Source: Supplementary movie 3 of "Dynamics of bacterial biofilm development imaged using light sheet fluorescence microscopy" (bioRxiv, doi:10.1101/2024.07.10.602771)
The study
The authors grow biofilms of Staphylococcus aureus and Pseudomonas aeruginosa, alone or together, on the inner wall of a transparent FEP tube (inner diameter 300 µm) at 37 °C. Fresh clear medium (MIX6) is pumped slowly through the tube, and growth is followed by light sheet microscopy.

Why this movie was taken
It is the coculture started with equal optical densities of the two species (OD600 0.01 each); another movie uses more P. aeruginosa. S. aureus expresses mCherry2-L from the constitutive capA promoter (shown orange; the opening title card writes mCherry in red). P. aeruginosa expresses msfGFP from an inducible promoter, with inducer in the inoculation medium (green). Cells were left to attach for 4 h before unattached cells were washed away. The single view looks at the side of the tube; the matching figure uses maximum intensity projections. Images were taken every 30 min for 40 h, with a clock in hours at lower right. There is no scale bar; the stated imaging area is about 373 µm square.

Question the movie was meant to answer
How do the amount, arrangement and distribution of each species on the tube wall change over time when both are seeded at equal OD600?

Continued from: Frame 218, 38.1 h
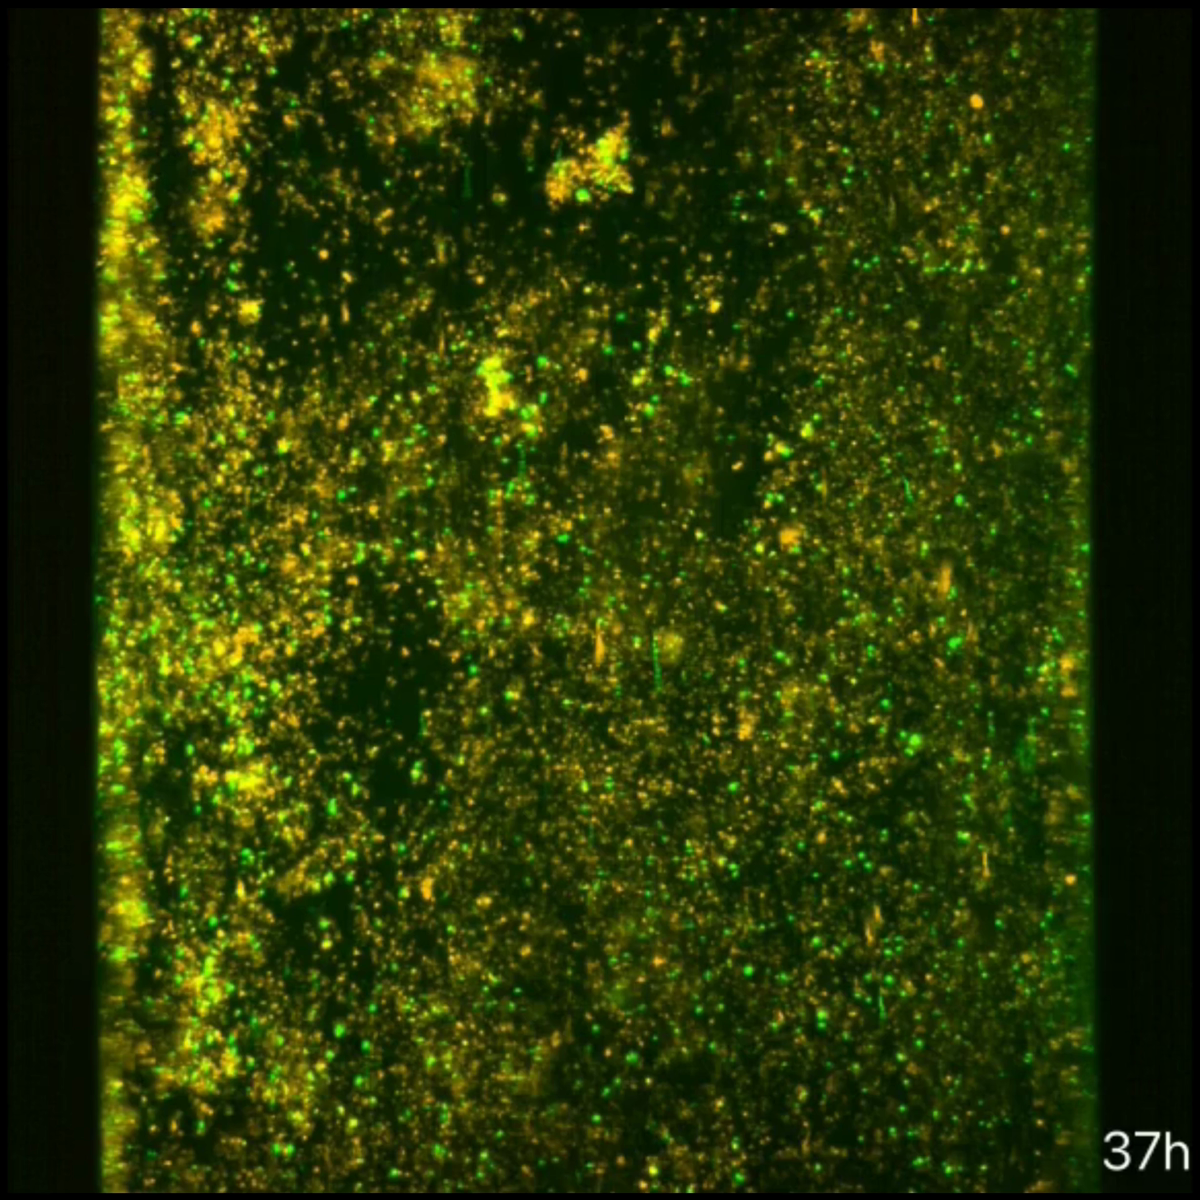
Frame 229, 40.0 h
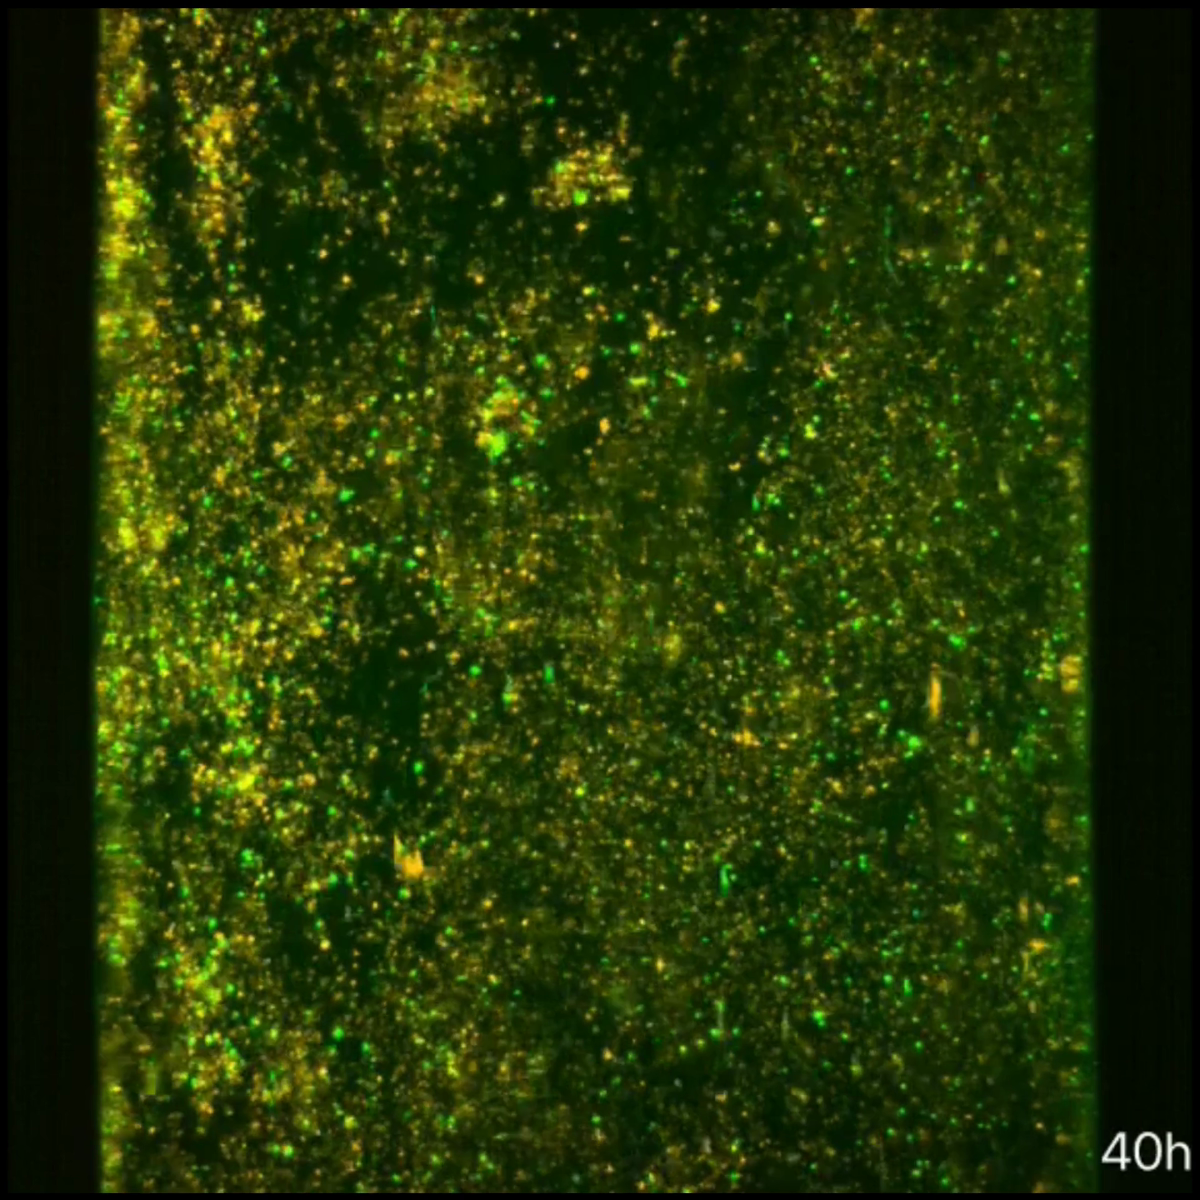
S. aureus ends the movie as a thin, eroding scatter instead of rebuilding its biofilm. The isolated cluster loses its taller bright part and flattens into a dim, grainy patch, while the narrow remnant of its neighbour opens by about 39 h into a loose ring of cells and tiny clumps. These changes of shape support real loss of cells and cohesion, although the dimming of mCherry2-L could also come from bleaching, lower expression or display settings.

Short mCherry streaks keep appearing in new places, mostly for only a frame or two, so S. aureus clumps are probably still being dragged along or briefly caught by the wall.

P. aeruginosa makes up a growing share of the signal: mean mCherry2-L has more than halved since 30 h, while mean GFP has held or risen slightly. A GFP-rich group persists at one end of the opened remnant as S. aureus thins around it, perhaps a small microcolony or simply cells unmasked. Most of the GFP gain is a diffuse layer over the wall, while distinct GFP points become fewer, so it may be unresolved cells or released fluorescence. Equal seeding thus yielded early S. aureus dominance, then dispersal into a thin mixed layer shifting toward P. aeruginosa, without a dense P. aeruginosa biofilm or demonstrated killing within 40 h.

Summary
S. aureus builds cohesive clusters that first expand, then host P. aeruginosa, and finally disperse. By the movie's clock, S. aureus clusters grow and fuse rapidly at 1–3 h, then more slowly to about 10 h. Sparse P. aeruginosa GFP specks are visible at 1 h and become hard to detect by 3 h. Abundant GFP points appear on S. aureus clusters in one step by 9 h and multiply again by 11 h, too abruptly for division alone; recruitment, reporter changes or altered detection may contribute. Cluster outlines then stay nearly steady until about 22 h, probably because growth has slowed or is balanced by shedding.

Between 22 and 25 h the largest mass loosens and slumps along the tube, as if a weakened matrix yielded to flow. By 27 h it is a grainy mixture, and by 29–30 h even GFP-poor clusters are crumbling. At 40 h a thin scatter of both species remains, with GFP a growing share of the signal. The paper's S. aureus monoculture instead keeps thickening past 28 h, so P. aeruginosa probably promotes the dispersal; S. aureus's own dispersal and shear may help, and killing is not shown.

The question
The movie answers this partly: clearly for S. aureus arrangement, but only qualitatively for each species' amount. S. aureus starts as separate clusters, dominates the visible biomass at 7 h, and still forms large clusters at 20 h. P. aeruginosa is then mainly distributed over those clusters, most visibly on one flank, with little on bare wall. At 27 h the species occupy a loosened, mixed mass; at 40 h both are spread thinly across the wall. From 30 to 40 h mean mCherry2-L more than halves while mean GFP holds, partly as a diffuse layer, so P. aeruginosa gains in proportion without forming dense colonies. The authors describe the final layer as mainly P. aeruginosa; here distinct mCherry specks still outnumber GFP points, so this view alone does not settle it. Changing reporter signal and display steps prevent reliable cell counts, and one projected view cannot establish depth or viability.

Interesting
1. S. aureus clusters may be P. aeruginosa's main foothold: at 20 h GFP points crowd them while bare wall stays sparse. Alone, or seeded in fivefold excess, P. aeruginosa spreads over the wall in the paper's other movies, so the bare wall is not simply unsuitable. Type IV pili guide it to S. aureus in another coculture (PMC11389416). Confidence is moderate, since projection hides depth. Optical sections, pili or matrix mutants, and P. aeruginosa added to preformed clusters would test this.

2. The largest S. aureus mass fails abruptly after hours of stability, suggesting a mechanical threshold. GFP-poor clusters fail later, which argues for soluble factors over strictly local contact. In the paper's other movies, coculture-conditioned medium disperses an S. aureus biofilm between about 21 and 24 h, whereas with HQNO added after 20 h much of it stays for roughly 20 h more. Rhamnolipids combined with caprylic acid or sophorolipids disrupt S. aureus biofilms under flow elsewhere (PMC4909806). Confidence is high for collapse, moderate for a soluble cause. P. aeruginosa rhamnolipid and protease mutants, S. aureus agr and nuclease mutants, varied flow and viability staining would separate dispersal, shear and killing.

3. S. aureus mCherry2-L dims by 7 h while clusters still expand, then brightens by 20 h with little expansion. Part of the later rise is a uniform jump of about a quarter in one step by 15 h, probably imaging or display. The gradual rise before it is stronger on the GFP-poor flank and could reflect reporter accumulation after growth slows, or oxygen-limited maturation easing. Confidence is low. Raw intensities under fixed settings, oxygen sensing and an oxygen-independent reporter would test this.

